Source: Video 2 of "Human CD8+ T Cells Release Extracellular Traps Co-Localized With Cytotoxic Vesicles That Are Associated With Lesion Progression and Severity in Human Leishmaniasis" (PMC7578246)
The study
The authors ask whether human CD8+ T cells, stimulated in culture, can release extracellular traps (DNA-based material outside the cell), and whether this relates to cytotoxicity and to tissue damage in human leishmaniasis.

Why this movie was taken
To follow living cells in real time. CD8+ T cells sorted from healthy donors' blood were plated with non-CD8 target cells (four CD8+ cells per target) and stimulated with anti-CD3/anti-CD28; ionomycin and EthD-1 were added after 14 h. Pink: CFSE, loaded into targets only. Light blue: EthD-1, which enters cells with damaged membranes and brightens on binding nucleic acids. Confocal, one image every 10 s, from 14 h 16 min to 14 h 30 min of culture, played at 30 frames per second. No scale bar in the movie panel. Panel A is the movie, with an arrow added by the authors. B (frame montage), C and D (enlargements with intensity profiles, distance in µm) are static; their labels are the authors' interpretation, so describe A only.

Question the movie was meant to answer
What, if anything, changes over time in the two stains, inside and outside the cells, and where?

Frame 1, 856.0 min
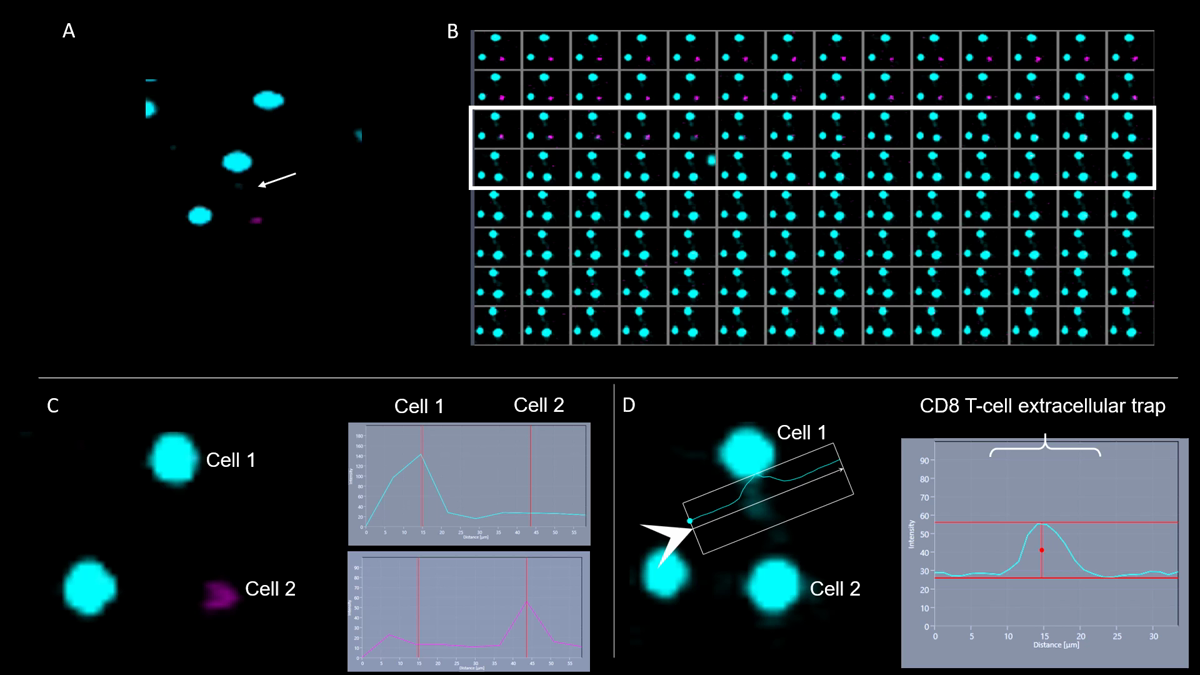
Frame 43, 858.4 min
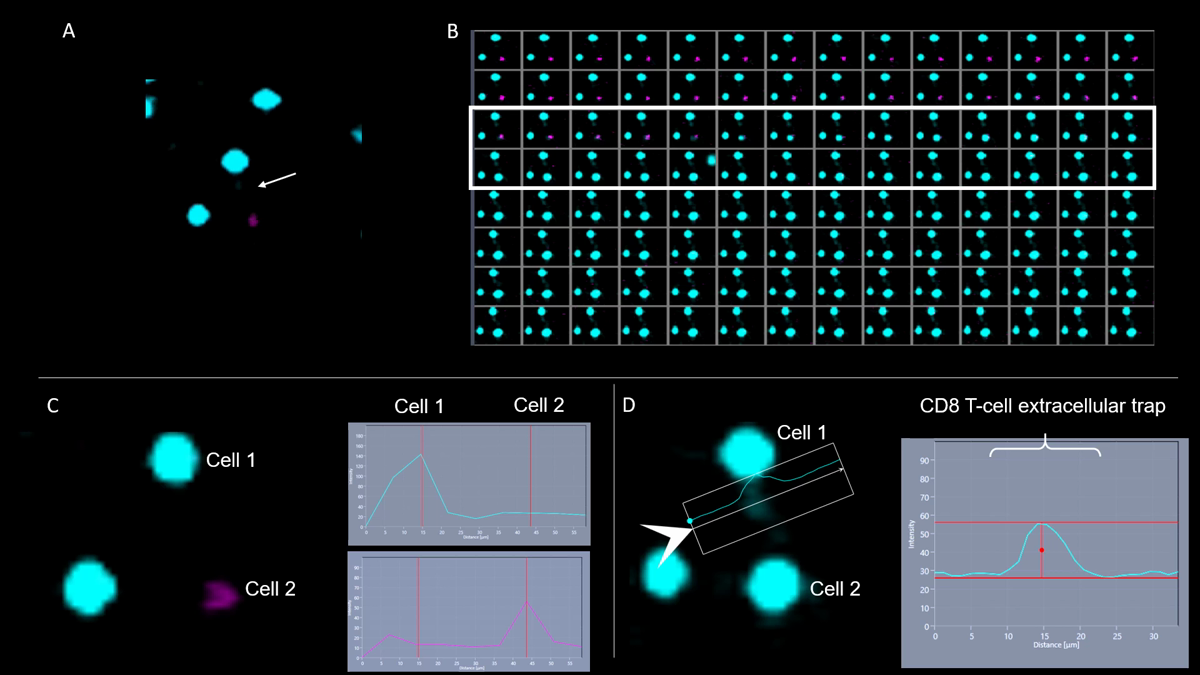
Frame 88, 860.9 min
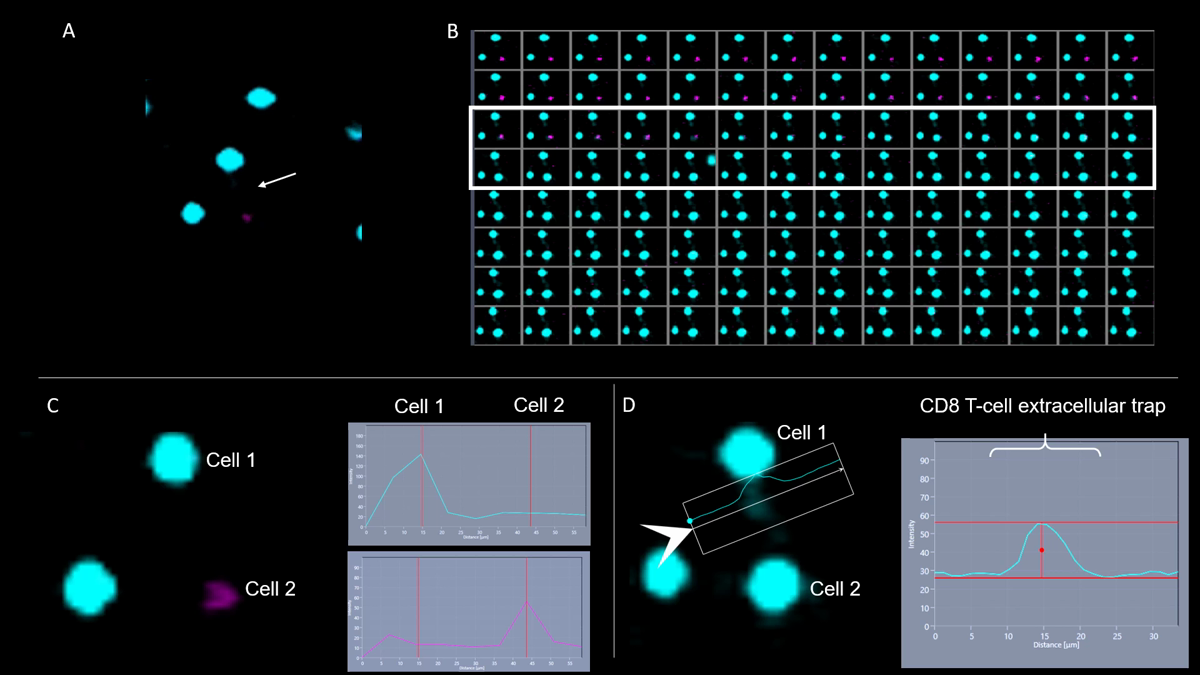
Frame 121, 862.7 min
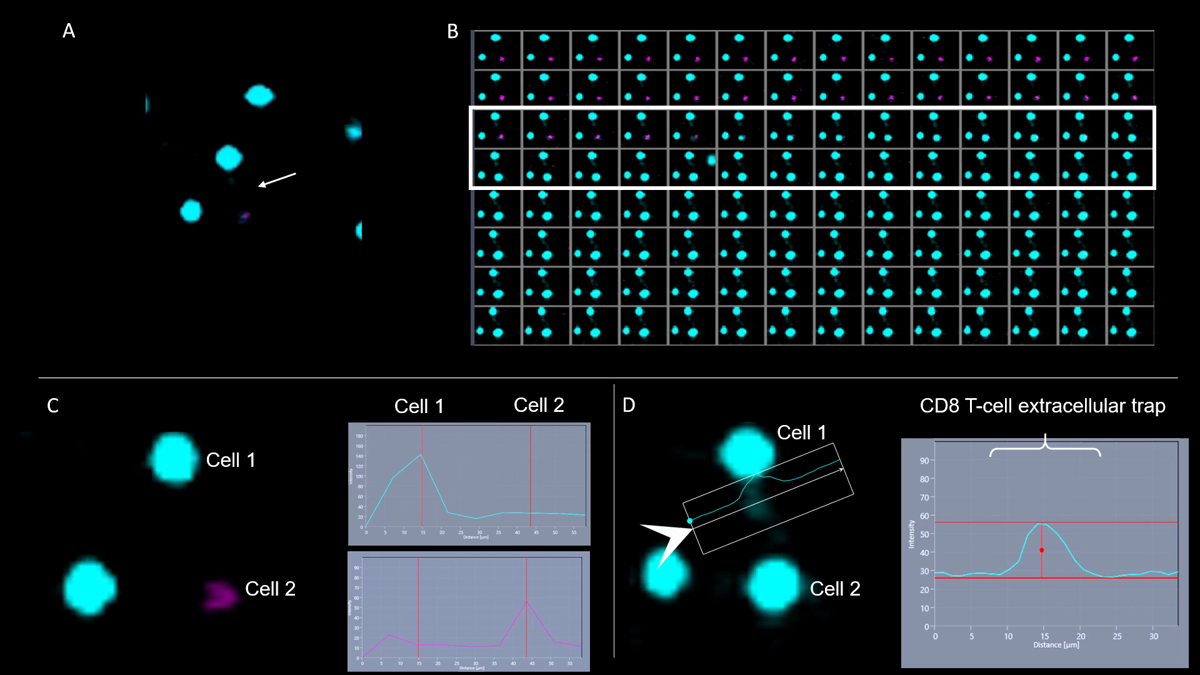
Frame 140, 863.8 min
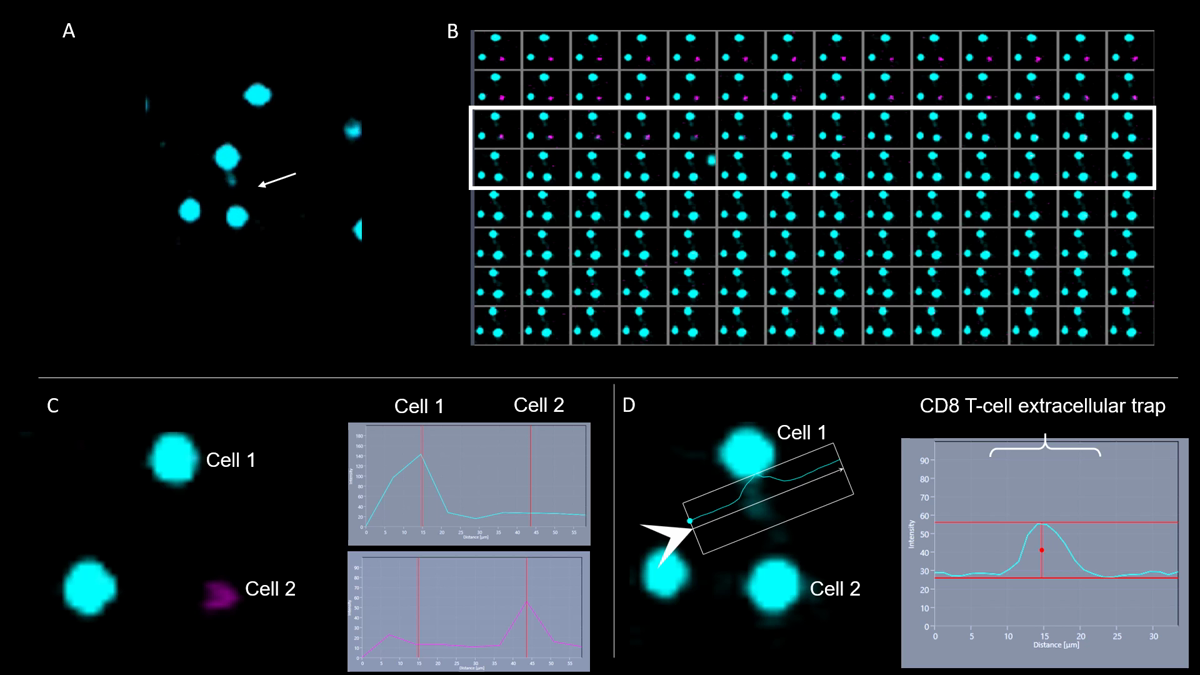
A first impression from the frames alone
The strand seems to light up in place, patch first, rather than grow out of the cell. A faint patch is already present at frame 1, separated from the upper cell by a dark gap. When the strand appears at about 863.2 min its brightest part is at that same position relative to the cell, and the gap toward the cell fills in the same step. A second segment, nearer the target, then appears from about 864.6 min, separated from the first by a dim gap. No advancing tip is seen. Extrusion from the cell should normally light the base first and move outward. Guesses that fit better: an existing thin thread or membrane tether that suddenly binds more dye, unpacks its DNA or moves into the focal plane; or DNA running along an already anchored thread. That would mean the apparent 'release' time is when the material became visible, not when it left the cell.

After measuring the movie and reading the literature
T-cell DNA strand brightens where a patch was
In the one cell pair filmed, a faint dye-positive patch sits beside a dye-filled cell for about 100 frames before the authors' marked "DNA release", which is mainly a sudden brightening at that same place, so the marked moment is probably when the material became easy to see and not when it first left the cell.

The source paper uses this movie to show a CD8+ T cell extruding a DNA strand toward a living target, which then dies. I asked whether the strand grows out or lights up where something already was. Everything here rests on one strand in one recording. It is the only one of three wholly visible dye-filled cells with such a patch.

Some tests that the claim needs cannot be run: there is no DNase, membrane dye, z-stack or raw data. And some measurements go against the first reader. The gap to the cell starts to fill from about frame 109, clearly by 117-123, and for a few frames is brightest nearer the cell. At the main step the far end also advances 2-3 pixels, roughly 1 µm. The early profile simply scaled up does not reproduce the later one. So some outflow from the cell is likely.

What survives is this. After correcting drift with a neighbouring cell, a faint EthD-1 patch lies off the upper cell in summed frames long before the strand. It holds its place to within about 1-2 pixels and is absent from 22 of 24 sectors around that cell. It is seen in frame 1, rarely in frames 2-20, then in 70% rising to 100% of frames by 115. A darker gap separates it from the cell. The main brightening is one step, frame 128 to 129, over six times the usual variation, at the same peak position. Neighbouring cells and a separate spot do not jump. A second segment rises together along its length, with no outward front.

The montage aligns frame by frame with the movie: the authors' chevron for filament formation is frame 129, and their figure begins at frame 116, with signal already at base and patch. The target's EthD-1 signal rises from frame 115, before the step, which weakens the stated order of bright strand then death, though the earlier patch leaves prior contact possible.

The best reading is that material, probably nucleic acid, was already outside and then gained signal abruptly. Arrival, unpacking, dye access and a local move into focus remain open. In neutrophils, ionomycin is known to make cells dye-permeable and then leak DNA slowly, so this is a new case of a known kind, mainly useful as a correction to the release time. Frame timing is itself uncertain, because distinct frames at 10 s would span about 43 min, not 14. The other movie has no time axis.

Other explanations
(1) DNA runs out along an existing thread, base first, faster than the frame interval: 0.2. For: base filling at 109-128 and tip advance. Against: the patch was there first and peaked away from the cell. It still needs a pre-existing anchor. (2) The strand alone moves into the confocal plane: 0.15. For: one-step change, little shape change later, no z-stack. Against: only whole-field shift is excluded by unchanged neighbours. (3) A bleb or apoptotic body on a string becomes leaky to EthD-1: 0.1, overlapping the best explanation. For: bead with thin neck; apoptopodia are described in T lymphocytes. Against: nothing direct; no membrane marker. (4) Compression or black-level artefact creating patch or step: under 0.05, as the position is fixed, the profile dips and recovers, and the montage rendering repeats the step. (5) Simple extrusion with first exit at 129: under 0.05, contradicted by the earlier patch.

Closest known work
Nearest: PMC5423591 (opened): with ionomycin, neutrophils become PI-permeable within 15 min and DNA then slowly leaks out, unlike PMA NETosis. Same: ionomycin, impermeable dye, dye-filled cell, DNA-like material leaving it. Left as new: a patch fixed outside a presumed CD8+ T cell that brightens in place in one step, and the correction to this paper's release time. PMC6138659 (opened): chromatin swelling, then abrupt local membrane rupture and NET release; no prior outside patch in the passages read. PMC5529471 (opened): dye entry and NET release are separate events. PMC4490561 (opened): apoptopodia and beaded strings, with nuclear DNA kept out of monocyte beads; bears on rival 3. PMC7578246: source. My searches returned no other T-cell trap time-lapse; they cover only openly licensed papers.

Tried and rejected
Whole-field focus, gain or stage jump (no matching change in other cells or spot). Halo of a bright cell (22 of 24 sectors empty; 2 of 3 cells have no satellite). Random speckle (fixed position). Pure brightening of one unchanged profile: rejected too, and this goes against the first reader, since scaling the early profile gives 17 where 73 is seen in the gap (arc 18 px) and 1 where 38 is seen at the tip (30 px); clipping blocks a stricter test. Faint bridge and flank signals near the target (frames from about 135-150) were too weak or confounded with the growing target edge to serve as second strands. Frame 148 was masked (floating object).

